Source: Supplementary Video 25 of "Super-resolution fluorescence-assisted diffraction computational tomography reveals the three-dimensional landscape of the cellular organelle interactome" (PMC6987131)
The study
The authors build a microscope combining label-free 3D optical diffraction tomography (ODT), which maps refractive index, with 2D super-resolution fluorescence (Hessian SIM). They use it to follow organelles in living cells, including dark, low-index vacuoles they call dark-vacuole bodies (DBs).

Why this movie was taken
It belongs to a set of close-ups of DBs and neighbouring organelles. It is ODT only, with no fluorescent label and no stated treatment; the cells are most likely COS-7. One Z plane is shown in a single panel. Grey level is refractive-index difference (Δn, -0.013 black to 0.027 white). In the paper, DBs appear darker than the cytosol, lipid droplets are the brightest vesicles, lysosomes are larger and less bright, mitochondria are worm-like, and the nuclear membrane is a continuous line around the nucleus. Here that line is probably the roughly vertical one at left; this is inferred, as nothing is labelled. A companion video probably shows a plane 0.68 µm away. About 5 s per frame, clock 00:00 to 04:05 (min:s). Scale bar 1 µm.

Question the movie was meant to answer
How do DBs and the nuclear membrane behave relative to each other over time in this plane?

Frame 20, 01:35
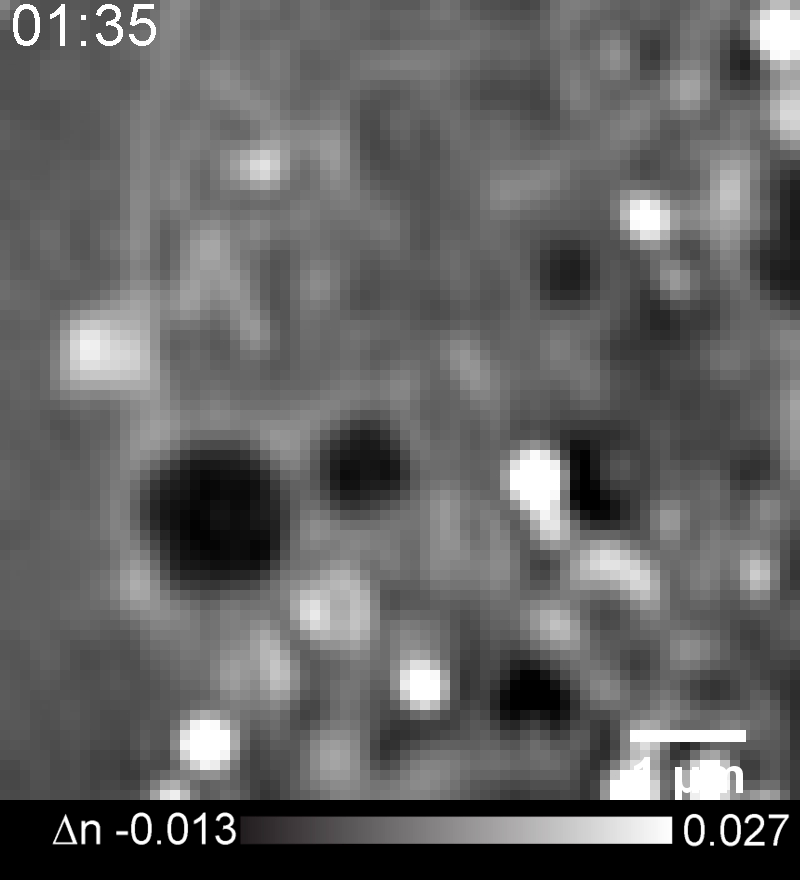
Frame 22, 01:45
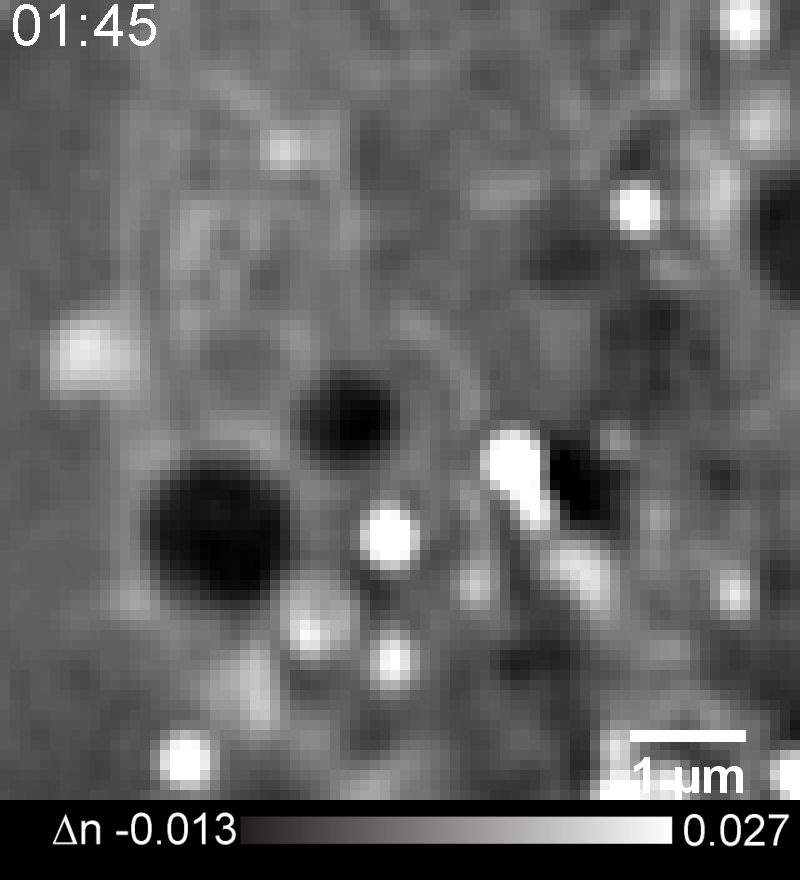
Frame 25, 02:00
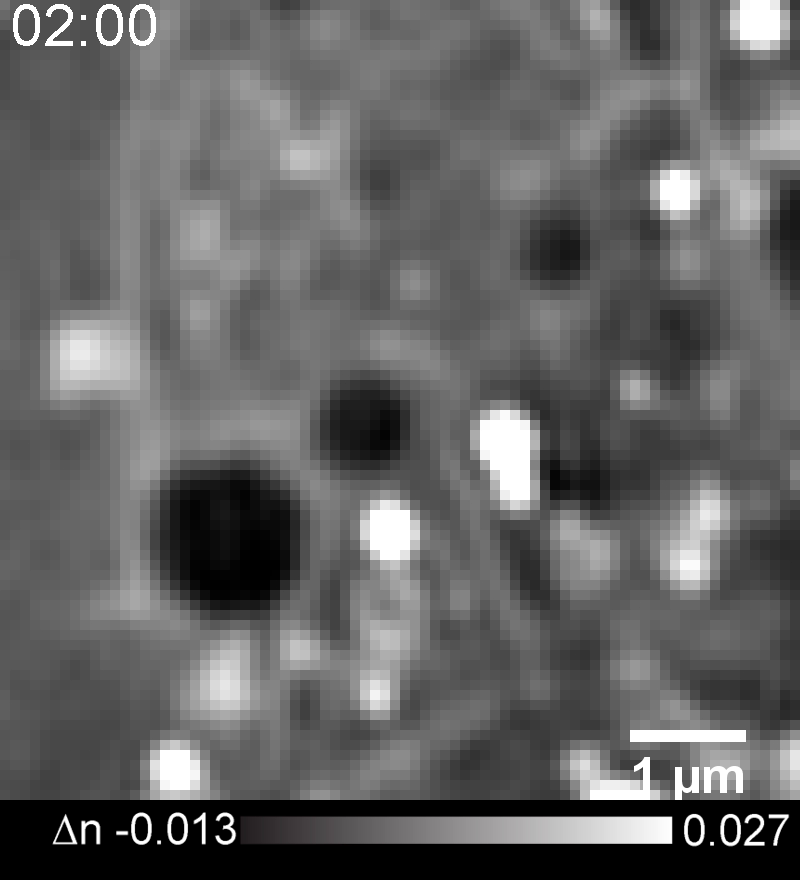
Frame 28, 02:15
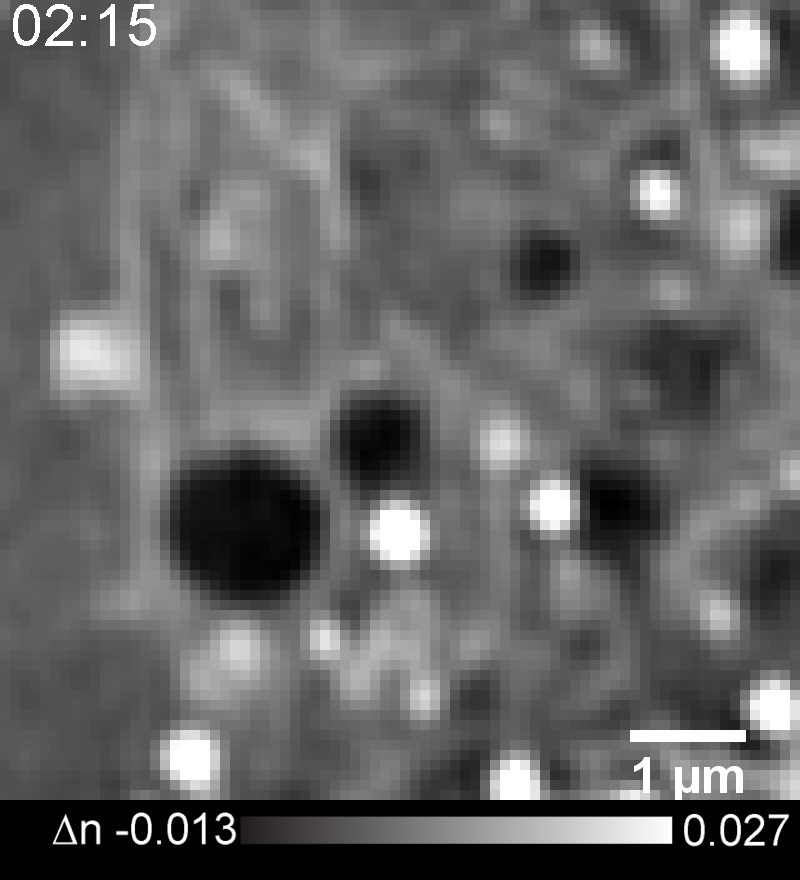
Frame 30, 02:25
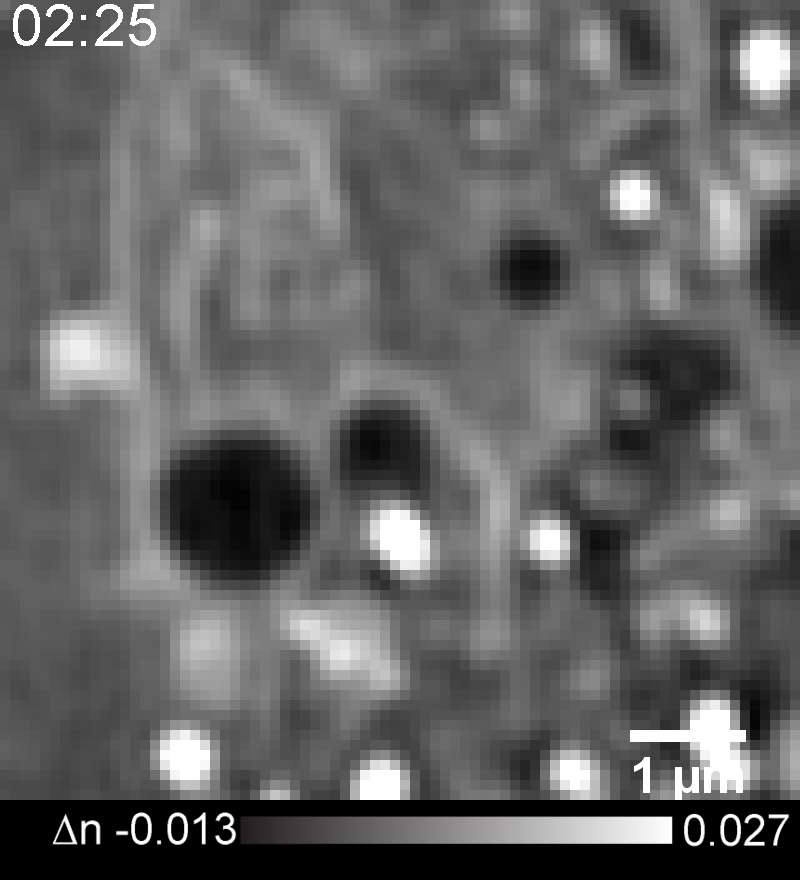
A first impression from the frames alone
The largest DB rides farther from the nucleus late in the movie at the same position along it. Seen: at matching distances from the dense wedge along the nucleus, the DB centre lies about 0.3 µm farther from the nucleus at 02:45, 03:45 and 04:05 than at 00:20-00:35 and 02:00, while the wedge hardly moves. Until about 02:10 the DB follows a slanted path (inward when away from the wedge, outward when toward it). Later its sliding is mostly parallel to the envelope, except for the dip at 03:05. Companion-plane notes place a lipid droplet at this flank from about 01:35. Inference: the droplet may act as a spacer, the DB may have changed track, or the envelope may have stiffened or tilted.

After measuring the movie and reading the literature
A vacuole sits farther from the nucleus late
In one living cell, one water-filled vacuole beside the nucleus sits about 0.3 µm farther out in the second half of a four-minute film, but with a single vacuole and a blurred nuclear edge the cause cannot be settled and slow random wandering could give the same picture.

One vacuole in one cell (1 of 1; no independent repeat) sits about 0.3 µm farther from the nucleus after 02:10 than before, compared at the same position along the nuclear edge: 1059 to 1384 nm in the best-filled bin. The wedge landmark and the straight upper envelope move only about 50 nm, the other way. The companion plane gives the same shift for the same vacuole, which supports the tracking and nothing wider.

Three results limit this. A slowly wandering trajectory produces such a step in 15% of simulations using the series' own autocorrelation. The vacuole was already as far out in frame 1, so it moved in and came back. The claimed change from a slanted to a parallel path is not established, because the slope intervals overlap.

Where does the extra distance lie? At matched positions about half goes with the nuclear edge moving out and less than half with a wider bright band between nucleus and vacuole. I tested whether that edge is more than the vacuole's own bright rim, and it is only partly so. In frames 3-27 edge and vacuole side move as one (r=0.99) and the rim looks alike on other sides. Just above the vacuole and away from the droplet the edge does move out, by about 60-115 nm. But fixed rows 40-44 show no change in raw position, and the edge below the vacuole goes toward the nucleus. A shallower dent is therefore my leading reading, at about 40%, not a shown mechanism.

The droplet suggested as a spacer is beside the vacuole from the first frame. It turns to the nuclear side by about 02:45, matching the second rise and the 03:05 dip, but the first rise comes while its bearing is still 153° against 150°. Its blur also widens the apparent gap. A depth change along a tilted envelope fails on timing at the onset, though it may add after 03:15. Stiffening cannot be tested without force.

The paper already describes this vacuole as firmly attached to the nuclear membrane with reciprocal shape changes, and as touching a droplet in the other plane. Its Fig. 5m stops at 01:40, before the shift. Droplets and yeast vacuoles that dent nuclei are known. What is left as new is one late offset of one vacuole. Full three-dimensional stacks of several vacuoles would be needed before giving it any cause.

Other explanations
1) Slow random wander of one DB with nearby cytoplasm, about 25%. For: AR(1) 15%; frame 1 already far out; neighbouring small DB moves in the same direction (step correlation 0.69). Against: matched bins barely overlap.
2) Lipid droplet (LD) as spacer, about 15%. For: it stays near the DB (0.85-1.29 µm centre to centre), swings to about 180° by frames 33-37, band width tracks its bearing in frames 28-50 (r=0.82), partial correlation of dx with bearing 0.59, and the 03:05 dip comes with bearing 158°. Against: onset (frames 28-32) has bearing 153° vs 150° before; partial correlation 0.09 in frames 3-27 and 0.21 in 34-50; frames 40-44 stay at +292 nm at 158°. The band correlation is inflated by droplet blur. The LD is beside the DB from frame 1, not from 01:35.
3) DB depth change along a tilted envelope, about 15%. For: envelope probably tilted; main-minus-companion radius goes from about -0.6 to +0.5 px. Against: radius difference moves -0.59 to -0.16 px with no shift (-12, +6 nm), then stays (-0.18, -0.11) while the residual rises to +309 nm. Could add after frame 40.
4) Drift or display artefact, under 5%: wedge and upper envelope go the other way.
5) Stiffer envelope: cannot tell, no force measured.

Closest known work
Nearest: PMC6987131 (opened, source): same DB, same contact and reciprocal deformation. Left as new: only that this 1 DB lies about 0.3 µm farther out after 02:10 at matched position.
PMC10120019 (opened, passages): LDs indent hepatocyte nuclei; differs, oleate-loaded cells and droplets rather than a vacuole.
PMC12084420 (opened, passages): LDs in shallow dents of the nuclear envelope; differs, no vacuole beside the LD in the passages read.
PMC9375157 (opened, passages): vacuole shapes and squeezes the yeast nucleus; differs, yeast in mitotic arrest.
PMC6922317 (opened, passages): label-free organelle and nuclear rotation; differs, whole-nucleus spinning.
PMC9376816 (not opened, abstract only): nucleus deforms around external obstacles.

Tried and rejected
Drift: landmarks go the other way. DB growth: half-width adds only 26 nm. One-way track switch: frame 1 is on the outer track, slope intervals overlap. 'Mainly a shallower dent', my first wording: withdrawn after the rim control, because edge and rim are not separable in frames 3-27 and the split is about half edge, under half band. Edge at DB-centre rows in late frames: spoiled by the droplet (-216±166 nm), not used. Edge below the DB: crowded by bright vesicles, and it moves the other way. Sphere estimate of depth (under 0.1 µm): unreliable because of axial blur; timing used instead.

